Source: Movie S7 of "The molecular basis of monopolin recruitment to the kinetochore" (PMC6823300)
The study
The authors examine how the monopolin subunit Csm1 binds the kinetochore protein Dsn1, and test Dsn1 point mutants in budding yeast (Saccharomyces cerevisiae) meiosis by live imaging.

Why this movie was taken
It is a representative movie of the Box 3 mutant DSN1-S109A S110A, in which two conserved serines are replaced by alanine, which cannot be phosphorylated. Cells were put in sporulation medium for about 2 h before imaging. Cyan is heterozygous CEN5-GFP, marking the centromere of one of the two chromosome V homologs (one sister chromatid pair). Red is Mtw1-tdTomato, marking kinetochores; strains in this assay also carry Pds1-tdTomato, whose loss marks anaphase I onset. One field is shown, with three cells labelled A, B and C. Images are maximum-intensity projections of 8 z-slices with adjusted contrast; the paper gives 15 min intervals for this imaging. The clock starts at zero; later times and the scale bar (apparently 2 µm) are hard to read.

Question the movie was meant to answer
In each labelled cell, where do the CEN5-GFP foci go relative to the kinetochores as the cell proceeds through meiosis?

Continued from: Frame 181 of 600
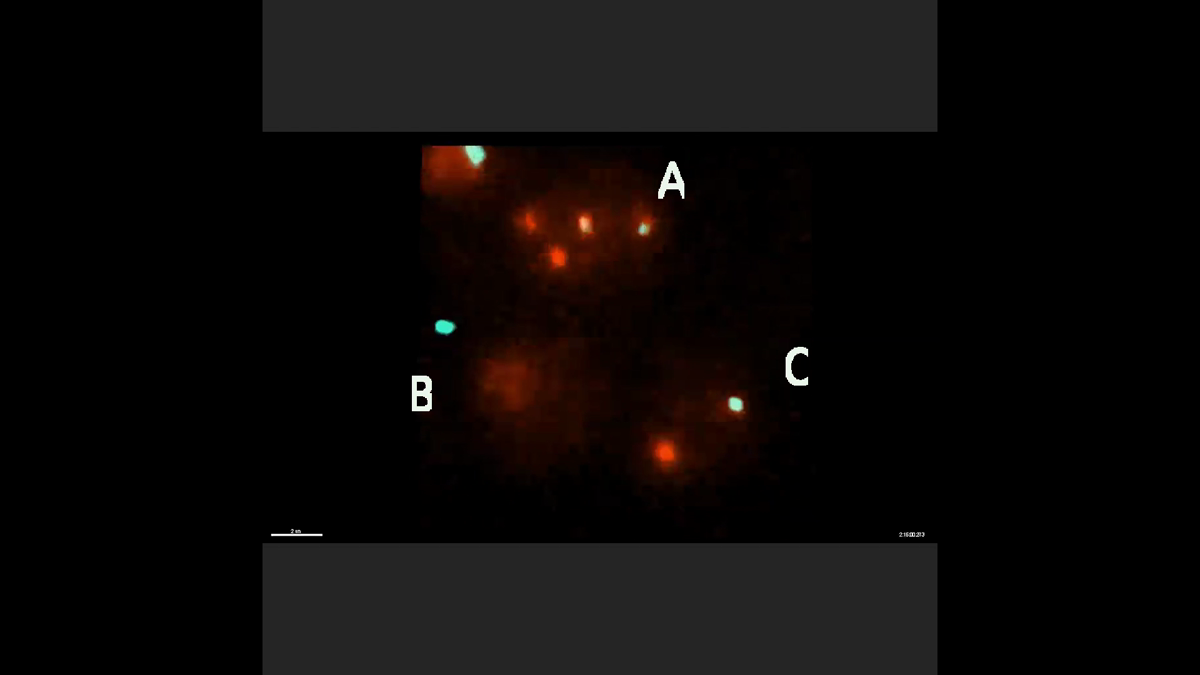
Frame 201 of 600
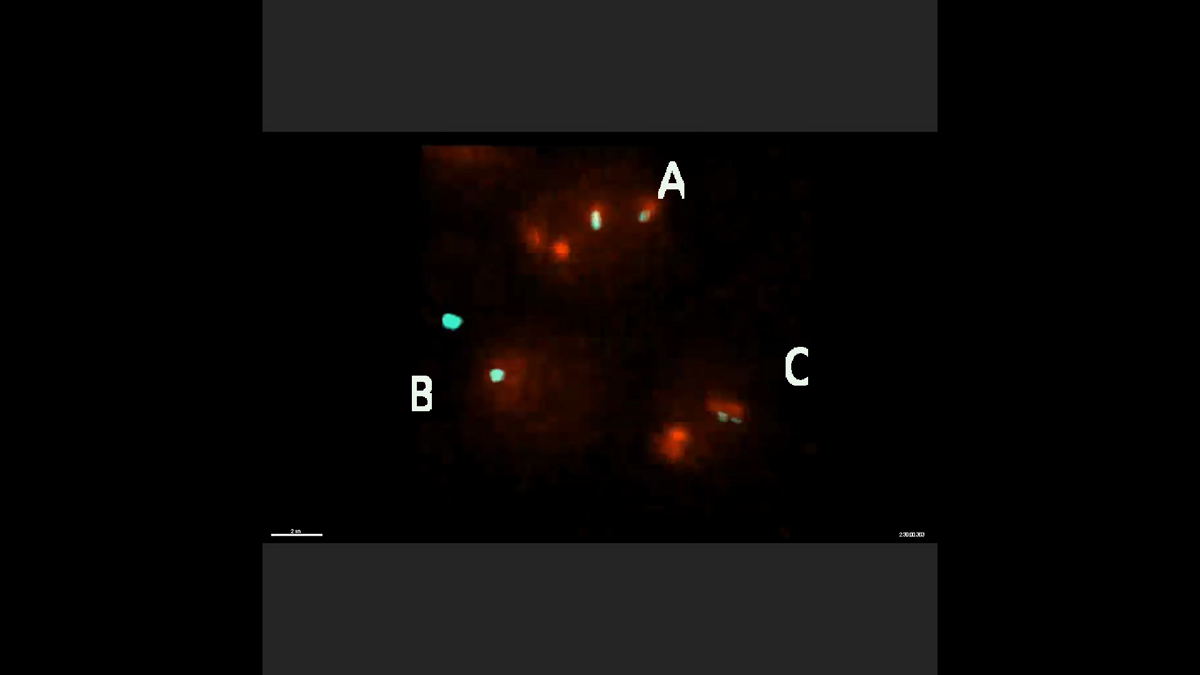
Cell C now gives stronger evidence that its labelled sisters stayed together at meiosis I. By about 2 h 30 min its single CEN5 focus has become two dimmer foci about 0.5 µm apart, both along the same Mtw1 kinetochore mass, while the other mass has none. Two foci on one mass are what both sisters in one nucleus should give, which weakens the worry that one was missing from the imaged depth, although movement between z-slices could also double a focus. That mass has stretched to over 1 µm, with CEN5 spread along it, and its partner has broadened. The masses have also closed from about 3.3 to 2.4 µm. The sisters are therefore probably coming under tension on a new meiosis II spindle, but neither mass has divided.

B's CEN5 focus has reappeared at its nucleus, so it had probably left the imaged depth. With one focus and a diffuse nucleus, B is probably still before anaphase I. A keeps its four products, two with CEN5.

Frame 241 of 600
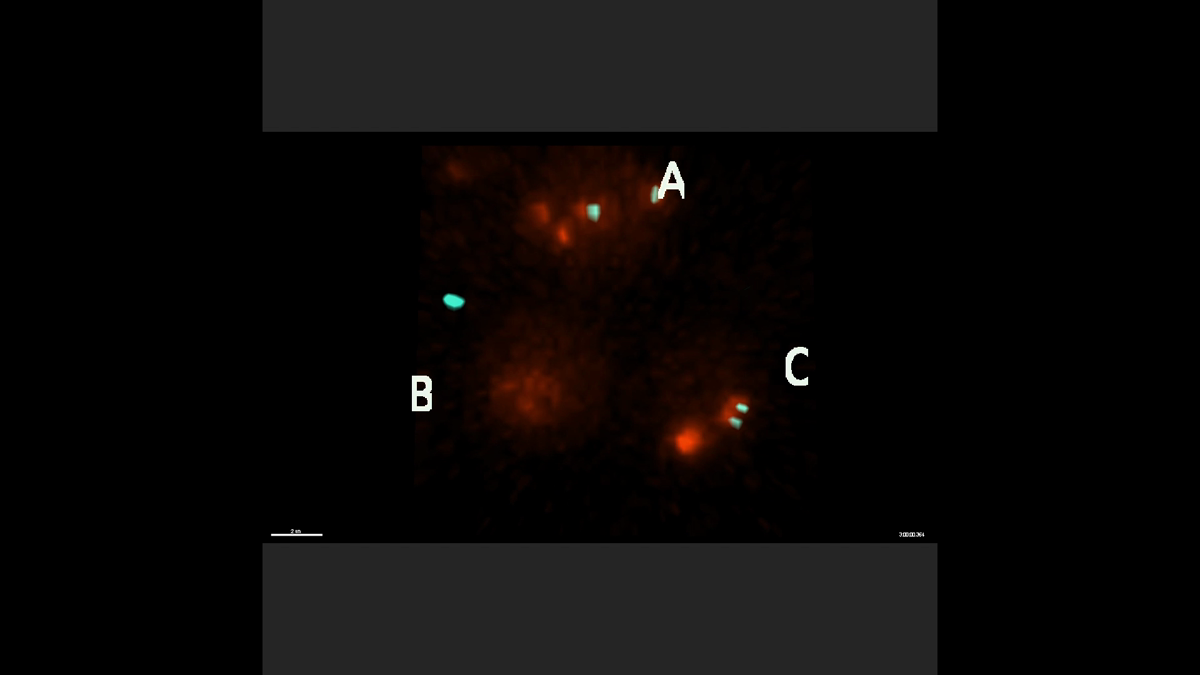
Cell C's labelled sisters have probably stayed in one nucleus and are now being tugged apart and drawn back together on a meiosis II spindle. By about 3 h its two CEN5 foci lie about 0.65 µm apart on the same Mtw1 mass, after having merged into one focus at about 2 h 45 min. Their reappearance on that mass, with none on the other, makes a z-slice artefact less likely and strengthens the case for co-segregation at meiosis I. Reversible separation fits sisters attached to opposite poles while remaining pericentromeric cohesin still holds them. C's masses remain about 2.2 µm apart and neither has divided, so anaphase II has not begun. The unlabelled mass has become rounder and tighter, perhaps as its kinetochores cluster on their own short spindle.

B has lost its CEN5 focus again, probably out of the imaged depth, but its diffuse nucleus persists. A still has four products, two with CEN5; their shifts add nothing new.

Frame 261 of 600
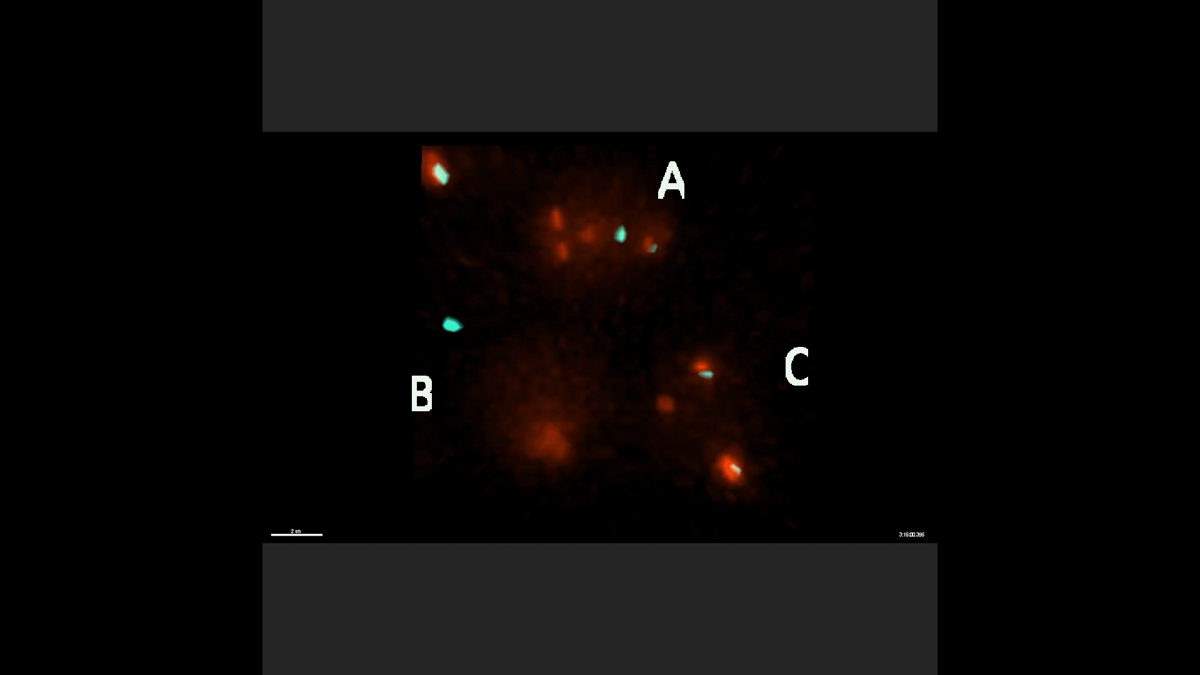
Cell C has gone through anaphase II within this interval, carrying its two CEN5 sisters to opposite poles. By about 3 h 15 min the foci that were 0.65 µm apart on one Mtw1 mass are about 4 µm apart, each against its own mass. The pericentromeric cohesin that had probably held them was presumably cleaved by separase once its protection ended. This supports co-segregation at meiosis I followed by normal sister separation at meiosis II, so C probably mono-oriented where A did not. C shows one unlabelled mass; the fourth expected mass may overlap the large, bright labelled one or lie outside the imaged depth.

A and C now end alike, with CEN5 in two products, so only the first division tells them apart. One of A's foci now lies about 1 µm from the nearest kinetochore mass, probably through nuclear movement.

B's nuclear tdTomato looks more compact, perhaps as kinetochores gather, but without CEN5 or paired masses it remains unscored.

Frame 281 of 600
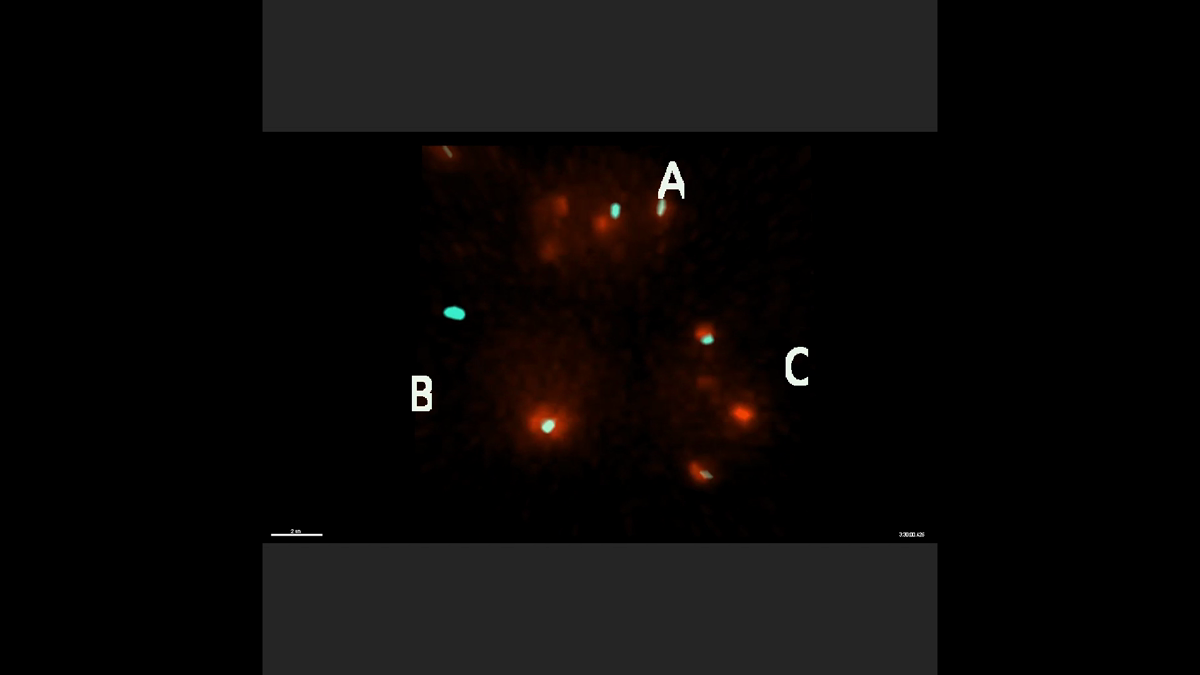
Cell C has now resolved all four meiosis II products. By about 3 h 30 min its kinetochores form four Mtw1 masses. A bright unlabelled mass has appeared about 2 µm from the former position of the large labelled one, which has itself moved about 1 µm and become dimmer. The mass missing from the last frame was therefore probably overlapping it. The CEN5 sisters have moved from about 4 to 5.3 µm apart, each still against its own mass, as expected if an anaphase II spindle kept lengthening. The two unlabelled masses lie between them, about 1.9 µm apart. Four masses alone cannot show which pairs shared a spindle, so C's co-segregation at meiosis I still rests on the earlier frames with both foci on one mass.

B's tdTomato has tightened into a brighter core, with a single CEN5 focus now overlapping it, much as in A and C before anaphase I. Its kinetochores are probably gathering on a metaphase I spindle, but the surrounding haze persists, so Pds1 is probably still present.

A keeps four products, with its stray CEN5 focus nearer a kinetochore mass.

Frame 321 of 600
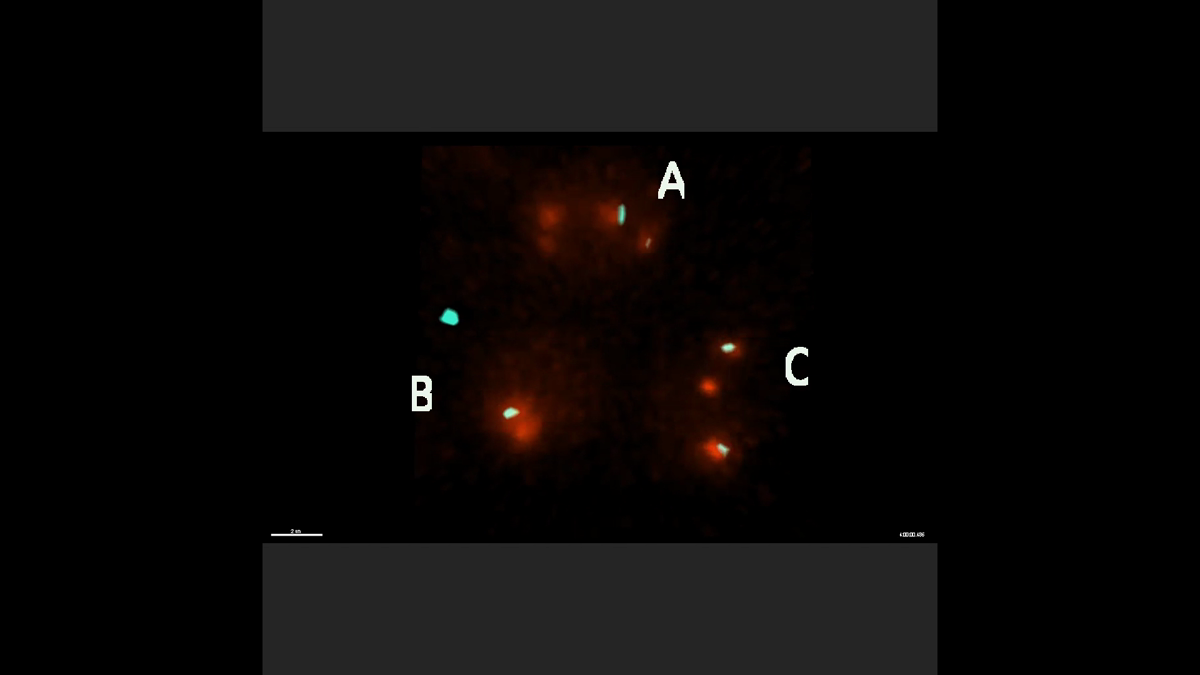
Cell B's kinetochores have probably bi-oriented on a lengthening meiosis I spindle. Its single tdTomato core stretched into a bar and, by about 4 h, shows two lobes roughly 0.9 µm apart, as expected when homologs are pulled toward opposite poles while crossovers and cohesin still hold them together. The haze around the lobes persists, so Pds1 is probably not fully destroyed and anaphase I has not clearly begun. B's CEN5 dimmed, then returned as one bright focus on one lobe. That suggests both sisters face the same pole, but an unsplit pair cannot yet be scored, as A's sisters also formed one focus before anaphase I.

In C, the CEN5 sisters have come in from about 5.3 to 4 µm, probably because the anaphase II spindle has broken down and the nuclei are relaxing. The bright unlabelled mass moved steadily toward a labelled one and now overlaps it, leaving three visible masses.

A's stray CEN5 focus again abuts its kinetochore mass, supporting nuclear movement rather than loss of the centromere from that product.

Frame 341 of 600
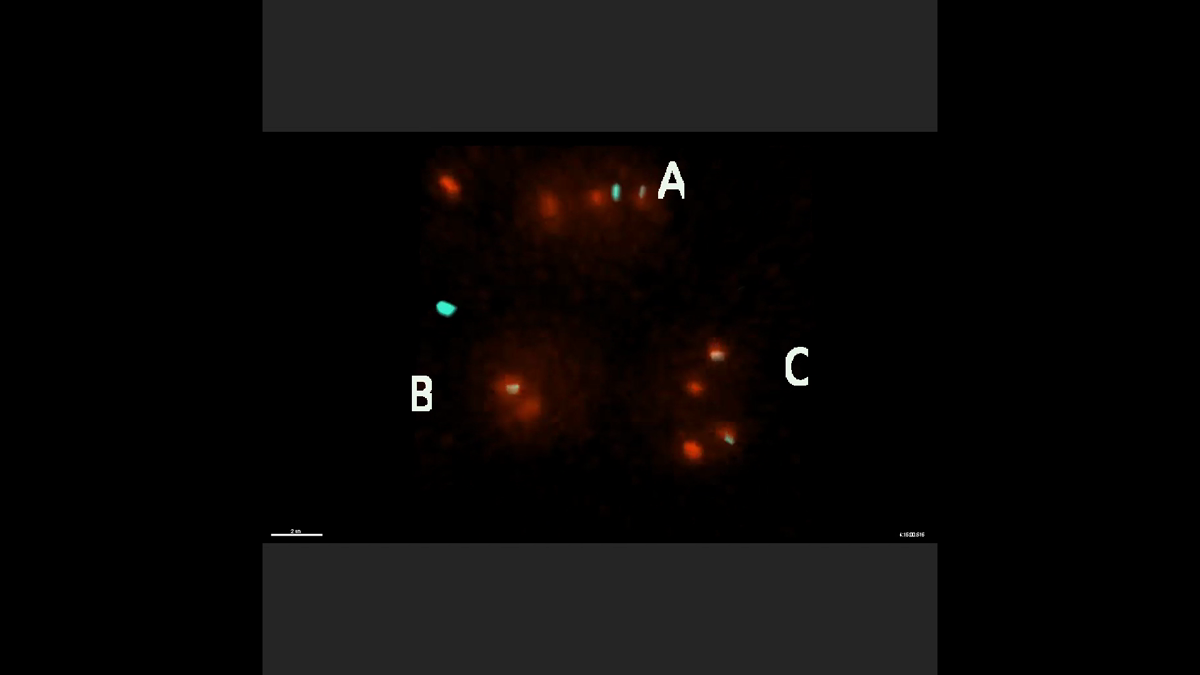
Cell B's kinetochores are probably still under bi-oriented tension on a meiosis I spindle. By about 4 h 15 min its two tdTomato lobes are more distinct but only about 1.1 µm apart, up from 0.9 µm. A and C reached roughly 4 µm within one interval once they divided, so B more likely remains in metaphase I, or at the very start of anaphase I, than in full anaphase. The haze around the lobes is fainter and more spread out, which could mean Pds1 is starting to fall, but loss of focus is also possible. CEN5 stays as one focus on the same lobe, favouring both sisters facing one pole without yet scoring them.

C again shows four products: the bright unlabelled mass lies about 1.5 µm from the labelled one it overlapped, so that was projection, not fusion. Its CEN5 sisters have closed from 4 to about 3.3 µm, continuing the relaxation.

A's unlabelled pair now overlaps as one elongated mass, and its stray CEN5 focus is again about 0.8 µm from its kinetochores, probably through nuclear movement. The mass at the field corner probably belongs to a neighbour.

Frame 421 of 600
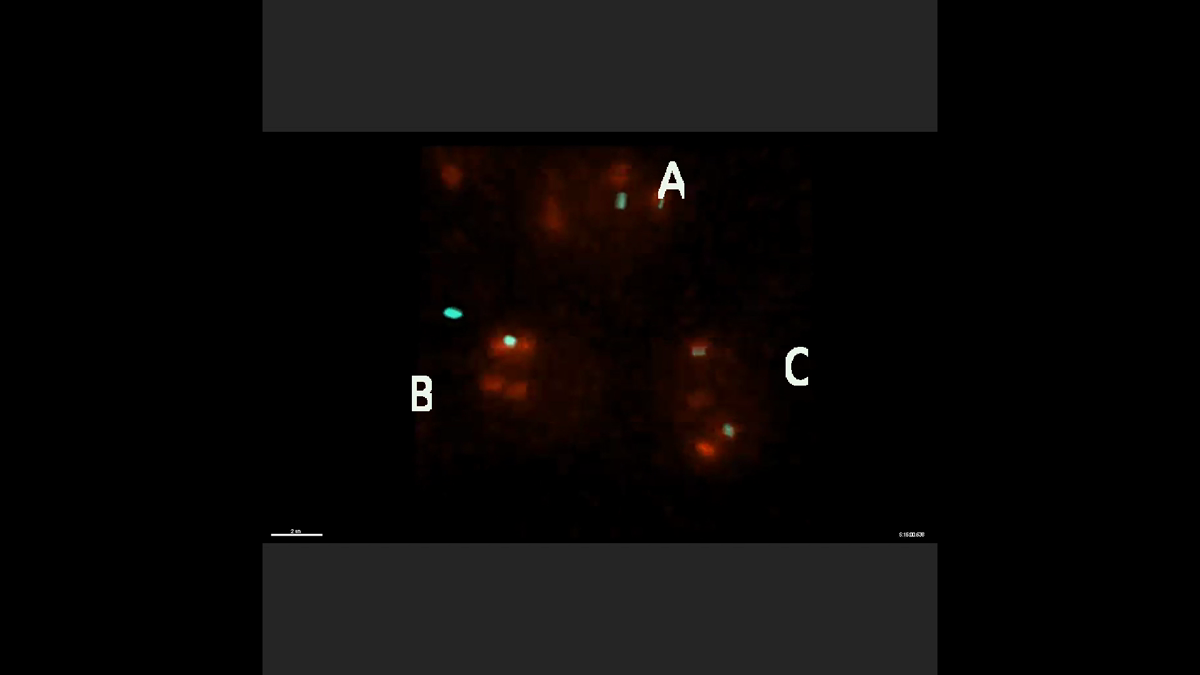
Cell B's kinetochores have split into two masses, but whether this is a completed meiosis I division is uncertain. At about 4 h 30 min its two lobes had nearly merged again into one core. By 4 h 45 min two Mtw1 masses lay about 1.7 µm apart, one with a single, very bright CEN5 focus and the dimmer one with none. They have stayed about 1.5 to 1.7 µm apart to 5 h 15 min, well short of the roughly 4 µm A and C reached, and B's haze has faded only gradually, so Pds1 loss cannot be timed. If this was anaphase I, with full elongation missed between time points or tilted in depth, both labelled sisters went to one pole, as in C. Alternatively, the first division stalled: cells lacking Dsn1's Csm1-binding region often fail to divide after Pds1 loss and build two spindles in one nucleus (PMC3701701).

The unlabelled mass has become two lobes about 1 µm apart, and the labelled one has stretched to about 1.7 µm. Two short spindles could be forming under either reading. CEN5 remains one focus.

A and C keep CEN5 in two products each. Their Mtw1 signal is fainter in places, perhaps from bleaching or movement in depth.

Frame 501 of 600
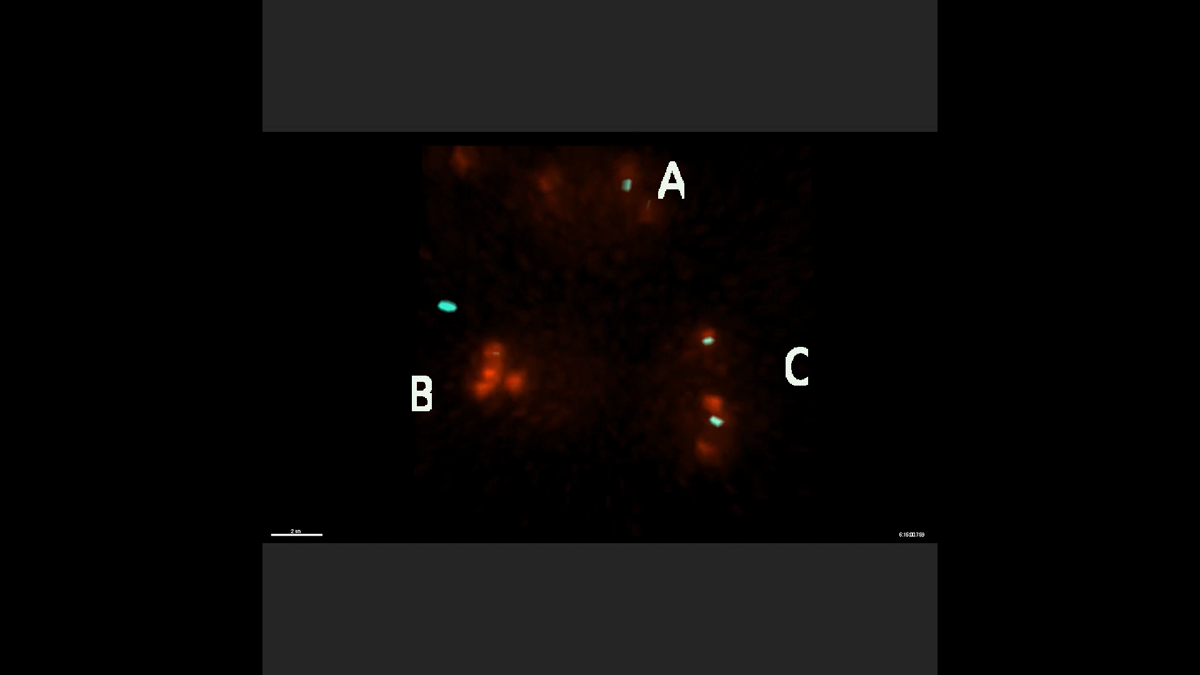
Cell B's labelled sisters are probably being pulled toward opposite poles of one short spindle. By about 5 h 45 min its single CEN5 focus had become two foci roughly 0.5 µm apart, each against one of two lobes of the labelled kinetochore mass and neither with the unlabelled pair. They merged again by 6 h, repeating C's behaviour before anaphase II. Remaining pericentromeric cohesin probably resists the pull, although movement between z-slices could also briefly double a focus. If B completed meiosis I, these are meiosis II spindles and the sisters had stayed together. If its first division stalled, two spindles sharing one nucleus could stretch the sisters in the same way, so this does not by itself show mono-orientation.

B's Mtw1 signal now resolves into four lobes packed within about 1.5 µm. This fits two short spindles, overlapping in projection, better than a completed final division, since anaphase II separated C's sisters by about 4 µm. CEN5 is only a faint sliver on one lobe, probably at the edge of the imaged depth, so sister separation cannot be scored.

C keeps its CEN5 sisters about 3 µm apart, and A retains two labelled products, one now very faint.

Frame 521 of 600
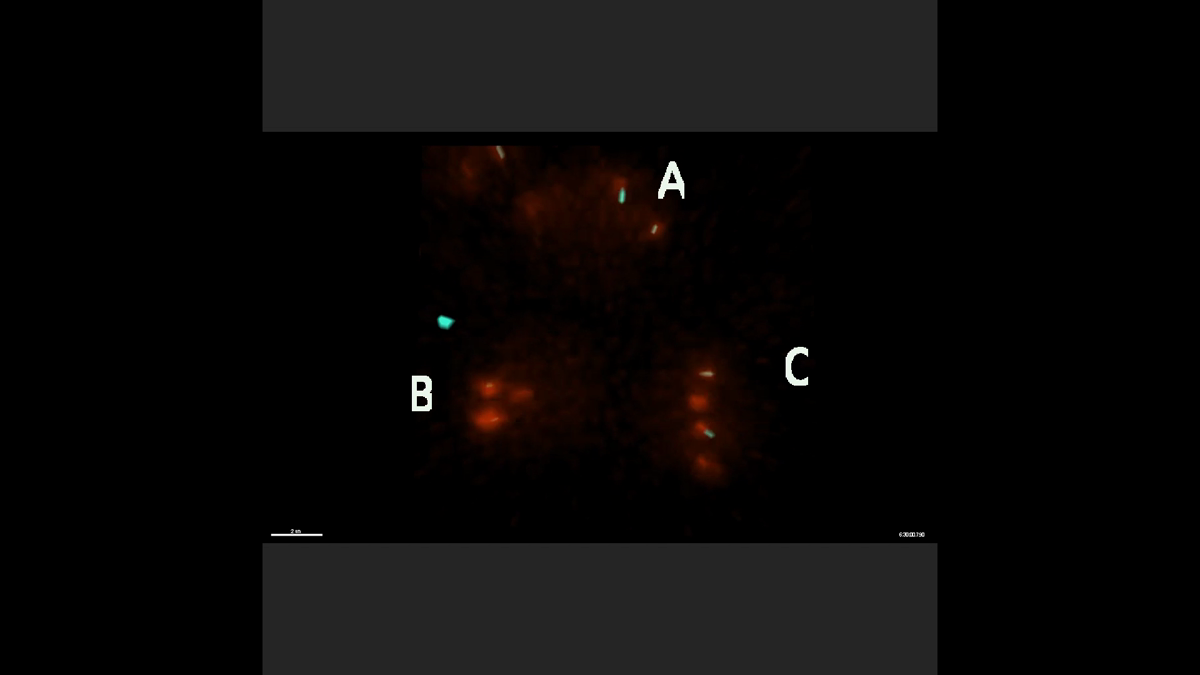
Cell B's kinetochores have not clearly divided further, so its labelled sisters are probably still under tension on short spindles. By about 6 h 30 min three Mtw1 masses are visible within about 1.5 µm, one large enough to hide a fourth, much as they were packed before. Two of them carry a very faint CEN5 signal, about 1.3 µm apart, wider than the 0.5 µm of the earlier stretching. This could be sisters stretched further apart or in very early anaphase. It could equally be noise, since both signals are only slightly above the level on unlabelled kinetochore masses. The movie does not report cohesin cleavage here, and a spindle at the start of elongation cannot be told from a tilted one, so B's sister separation remains unscored.

C's four products now form a row, with the CEN5 sisters closing from about 3 to 2.3 µm, perhaps as nuclei settle within the ascus. A's nearly lost CEN5 focus has returned, so it had probably left the imaged depth. The extra focus at the field edge probably belongs to a neighbour.

